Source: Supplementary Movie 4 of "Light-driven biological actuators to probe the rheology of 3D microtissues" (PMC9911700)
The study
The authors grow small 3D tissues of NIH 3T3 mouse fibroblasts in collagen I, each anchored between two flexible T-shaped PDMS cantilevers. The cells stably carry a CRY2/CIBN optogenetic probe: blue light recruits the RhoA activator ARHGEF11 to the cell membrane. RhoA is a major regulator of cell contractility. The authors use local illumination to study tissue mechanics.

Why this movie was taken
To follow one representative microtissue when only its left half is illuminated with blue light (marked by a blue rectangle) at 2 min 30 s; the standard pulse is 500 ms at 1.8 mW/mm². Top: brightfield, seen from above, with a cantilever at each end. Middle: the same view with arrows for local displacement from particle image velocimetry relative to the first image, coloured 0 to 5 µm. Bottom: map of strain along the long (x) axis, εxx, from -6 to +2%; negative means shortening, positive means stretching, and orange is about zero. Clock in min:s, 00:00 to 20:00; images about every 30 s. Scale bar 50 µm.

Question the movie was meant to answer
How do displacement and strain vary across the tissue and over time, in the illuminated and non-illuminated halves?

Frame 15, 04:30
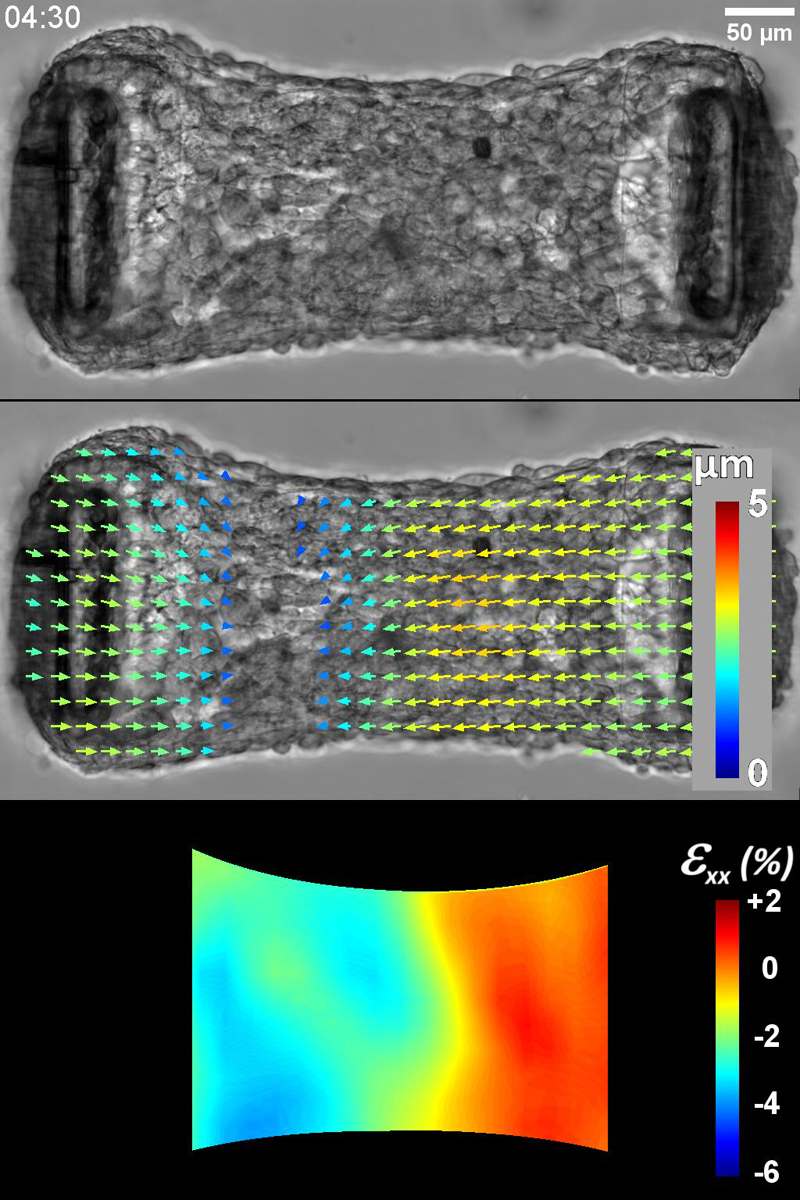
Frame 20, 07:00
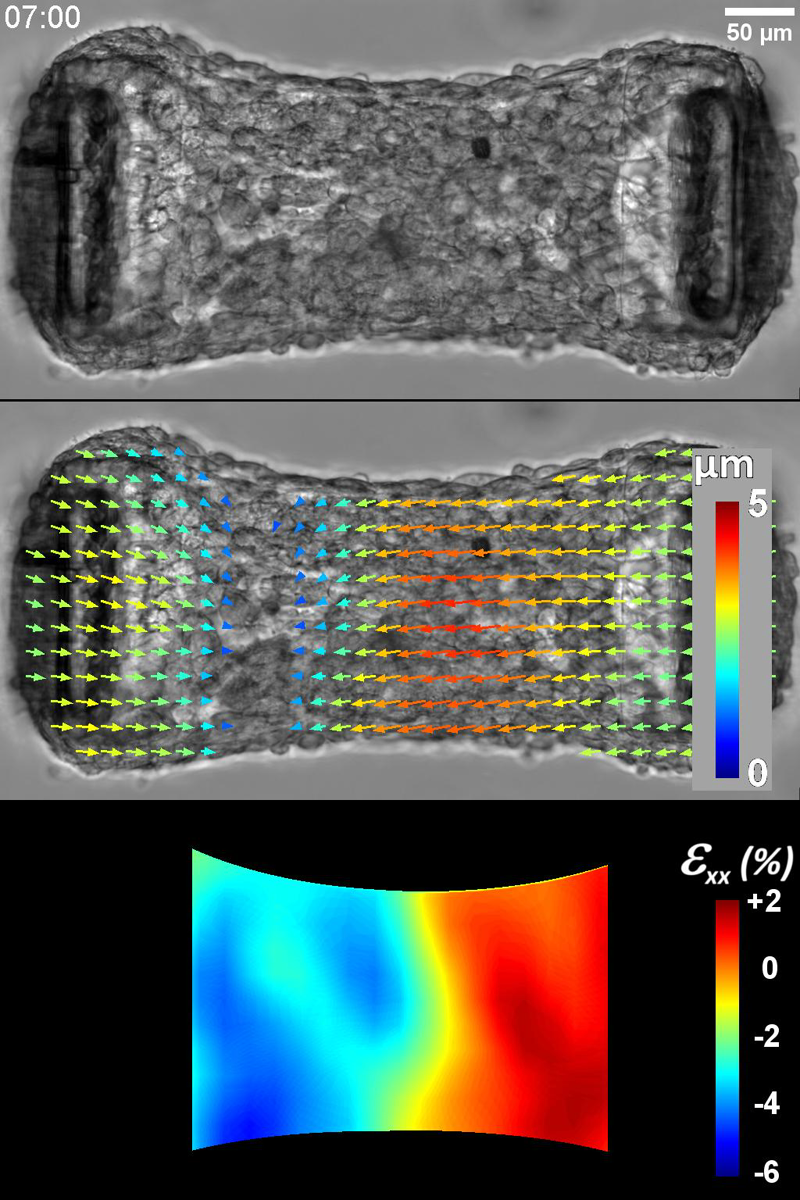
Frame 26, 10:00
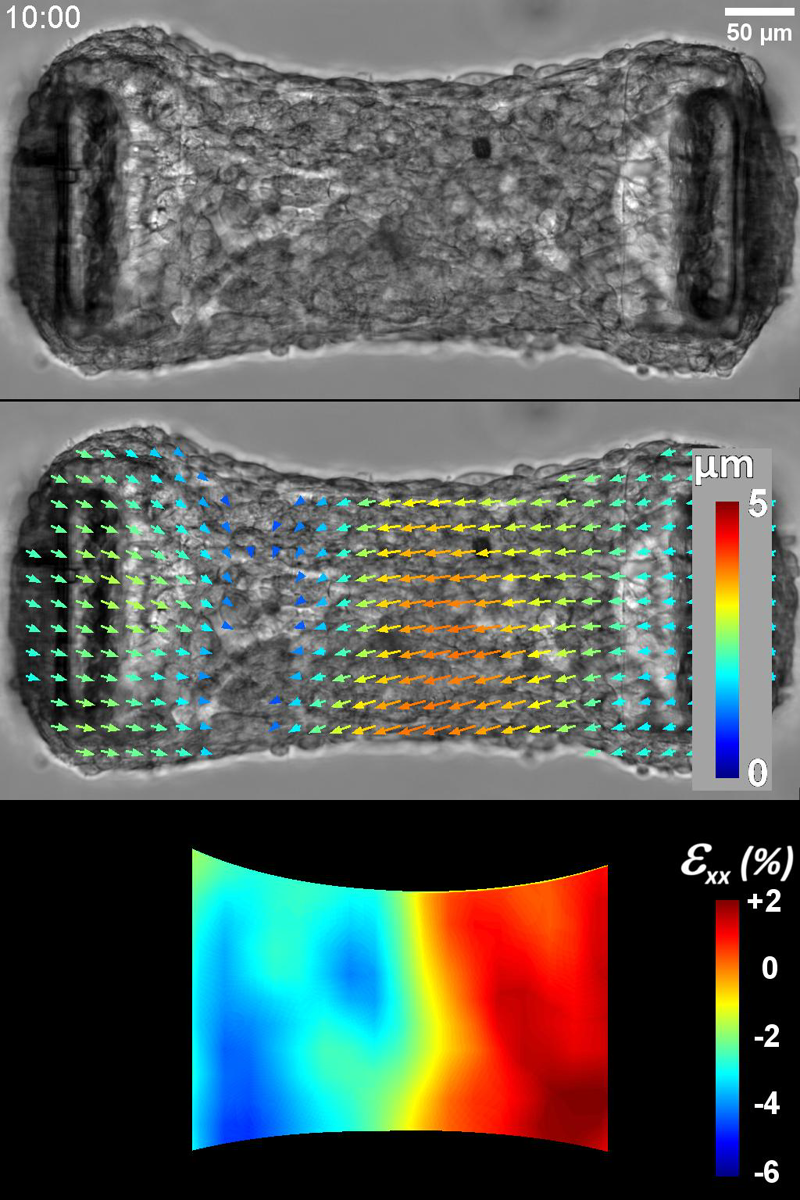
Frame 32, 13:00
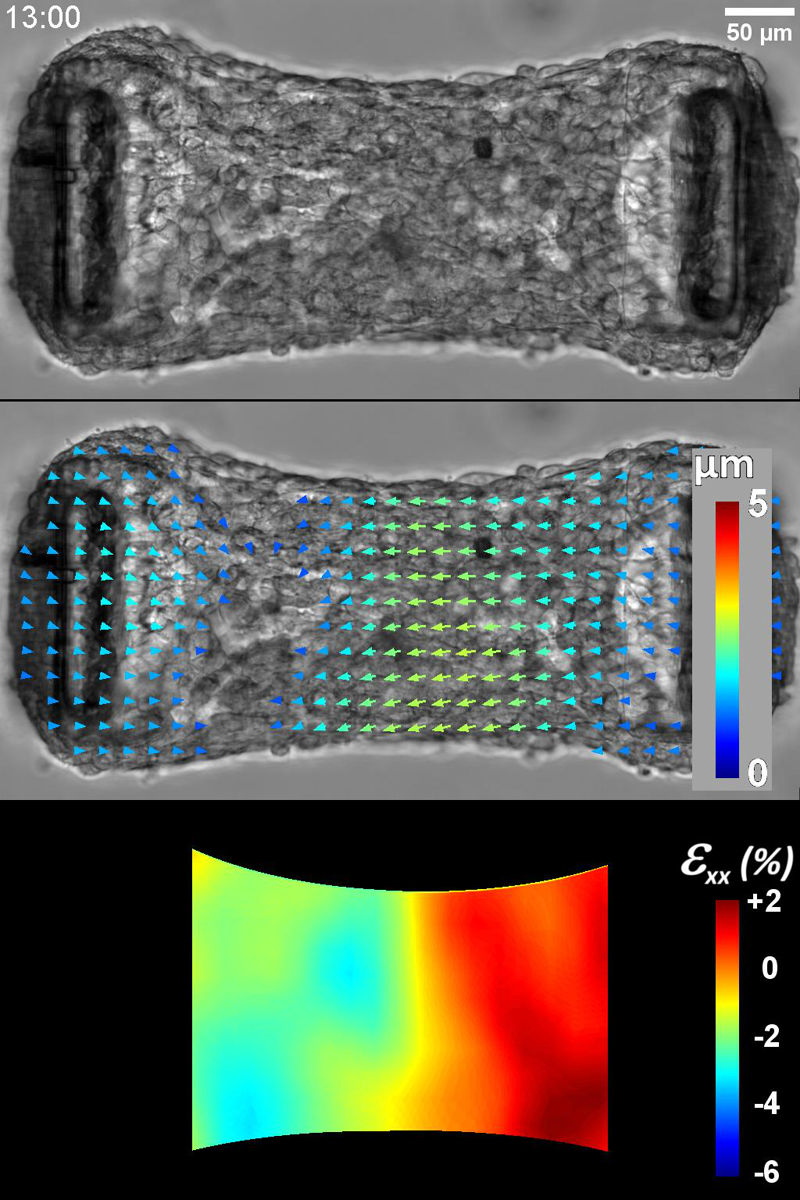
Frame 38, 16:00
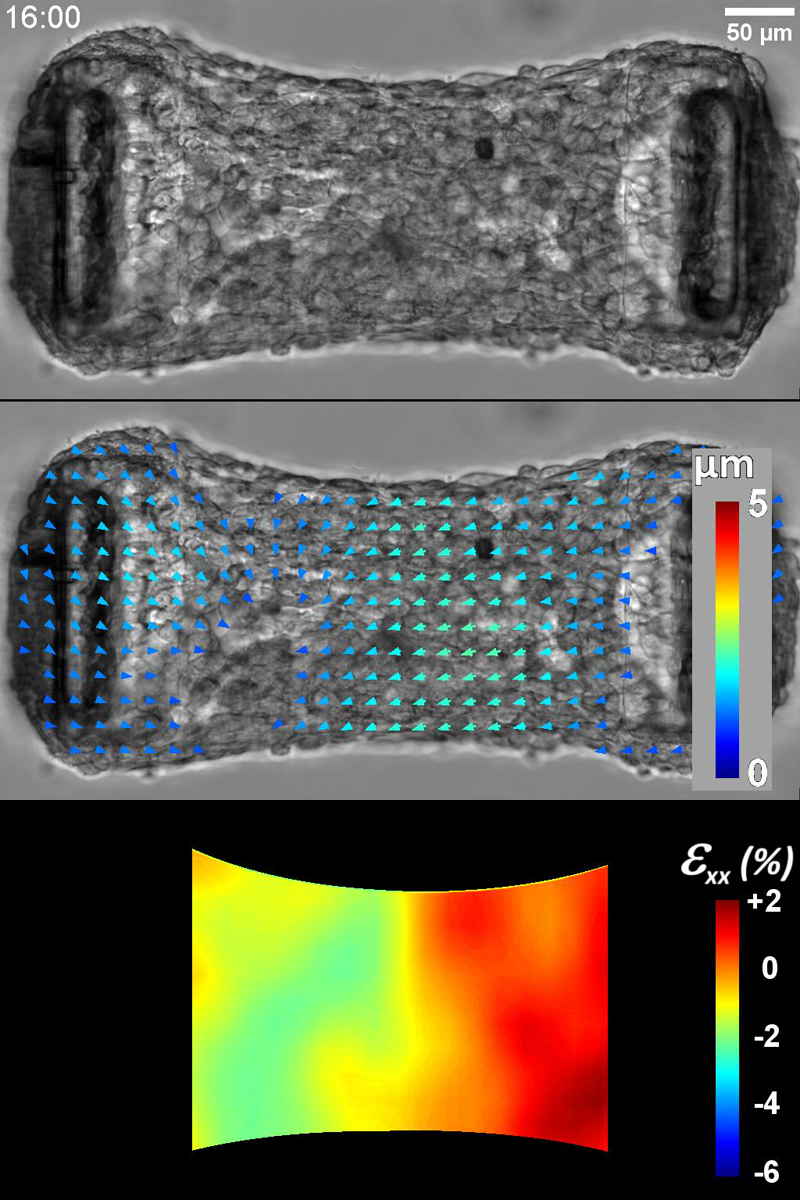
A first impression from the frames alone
The unstimulated half keeps stretching for minutes after tissue tension has started to fall, then recoils late. Seen: cap spacing, the readout of added tension, is most closed at about 05:30-06:30 and clearly recovering by 10:00. Stretch near the far lower corner keeps growing until about 09:30-10:00, and most of it remains at 13:00 when the load has fallen strongly. Shortening of the lit half peaks in between. Established: a purely elastic passive element follows its load without delay. Inference: the unlit side may creep (collagen and cell links yielding), redistribute fluid, or lower its own resting contractility when pulled. The last option would be an active mechanical response and cannot be told from creep here.

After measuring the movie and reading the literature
Unlit tissue half stretches later than force
When light makes one half of a small fibroblast tissue contract, the other half goes on stretching for minutes after the total pull has peaked; the delay is real, but the source paper already reports, plots and models it, and what the unlit cells do to cause it is untested.

The cause of the lag is untested in these movies: nothing was inhibited or reported in the unlit half. The lag itself is there. In Movie 4 the anchoring caps are closest, by 5.5 um, at about 05:30, have given back a quarter of that by 10:00 and more than half by 13:00. The unlit half is then only a third (strain map) to under a half (brightfield) of the way to its greatest stretch; it reaches 0.8-1% near 10:30 and, in the map, keeps 87% at 13:00. The lit half is shortest in between, at 07:30. Tracking the raw images without the authors' map agrees.

Across Movies 1, 4 and 5, all 6 pulses have at least one unlit zone that peaks after closure, and 7 of 9 zones do. In 4 of the 7 the plateaus are clearly apart; in 3, including the first pulse of Movie 1, they touch or overlap. Two of 9 zones, on the left of Movie 5, hardly stretch at all. Movie 2 agrees, with strain from the map only. A retarded spring-dashpot element describes Movie 4 and Movie 1 better than instantaneous elasticity; in Movie 5 the fits were poor.

This is what the movie and Fig. 3 were made to show. The legend gives maxima at 7'30" and 9'30", the text a delay of 200 +/- 64 s, and Fig. 3e an open loop for 22 tissues. The authors found no significant effect of lit width, collagen or collagenase or repetition, and longer delays with stiffer cantilevers, more light and TGF-beta. They infer bond turnover in the contractile network, with catch bonds as a hypothesis. Thus collagen yielding and fluid flow are disfavoured, cytoskeletal or cell-link yielding is favoured, and lowered contractility of pulled cells is open. Externally stretched microtissues behave in a related way.

My first version made more of a small early shortening in unlit zones. With matched brightfield windows it remains on the left of Movie 5 but not on the right, is absent in Movie 1 and depends on the window in Movie 4; the displacement method can smear shortening outward. I also wrote that the paper's strain split would hide it; the Methods use the slope over the whole unlit area, so that is withdrawn. Nothing new is left in the main finding.

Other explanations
1. Artefact of colours, PIV, drift or clock: about 2%. Against: brightfield gives the same lag in Movie 4 and Movie 5 right; imposed 1% stretch is recovered as 0.86-0.90%.
2. Fluid redistribution: about 5%. Against: delay n.s. with width; but n.s. is weak, and the medians in Fig. 4d rise somewhat for the widest pulse.
3. Collagen creep: about 5%. Against: collagen density, collagenase, six pulses.
4. Unlit cells lower contractility when pulled: 10-15%, overlapping with the main explanation; untested. For: not excluded, lag grows with load. Against: in epithelial doublets the receiver cell contracts actively.
5. Stray light weakly contracts the unlit half at first: about 7% as a contributor. For: Movie 5 left first values -0.28, -0.30, -0.50% (preSD 0.125, 0.035, 0.177); delay rises with irradiance. Against: Movie 5 right brightfield is +0.28, +0.19, +0.26%, so the map's dip there at the widest pulse (-0.39%) is not confirmed; absent in Movie 1 (+0.21, +0.03%); stiffness dependence is not expected from it. PIV areas of 64 px with 50% overlap and 3x3 differentiation can smear shortening outward.

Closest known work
PMC9911700 (opened): the same movie, lag and loop, 22 tissues. Nothing in the main finding is left as new.
PMC7500532 (passages read): externally stretched microtissues relax and recover as a stretched exponential; length steps applied from outside.
PMC5037370 (passages read): smooth-muscle microtissues, dynamics dominated by Hill-type actomyosin, matrix viscoplasticity seen after lysis.
PMC10511242 (passages read): opto-RhoA epithelial doublets; receiver contracts actively, no delay apparent at 1 min resolution.
PMC2675060, PMC2917357 (openings only): fluidization after transient stretch.

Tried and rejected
First colour decodings had a wrong zero or included part of the middle panel; replaced in a check. Movie 5 brightfield windows reaching close to the lit strip gave negative strain on the right (-0.42, -0.51, -0.91%), opposite to the map; matched outer windows gave positive, late stretch (a check was a crashed first attempt). Early shortening as a general feature was rejected. Local differences within the unlit half come from one tissue and are not claimed.

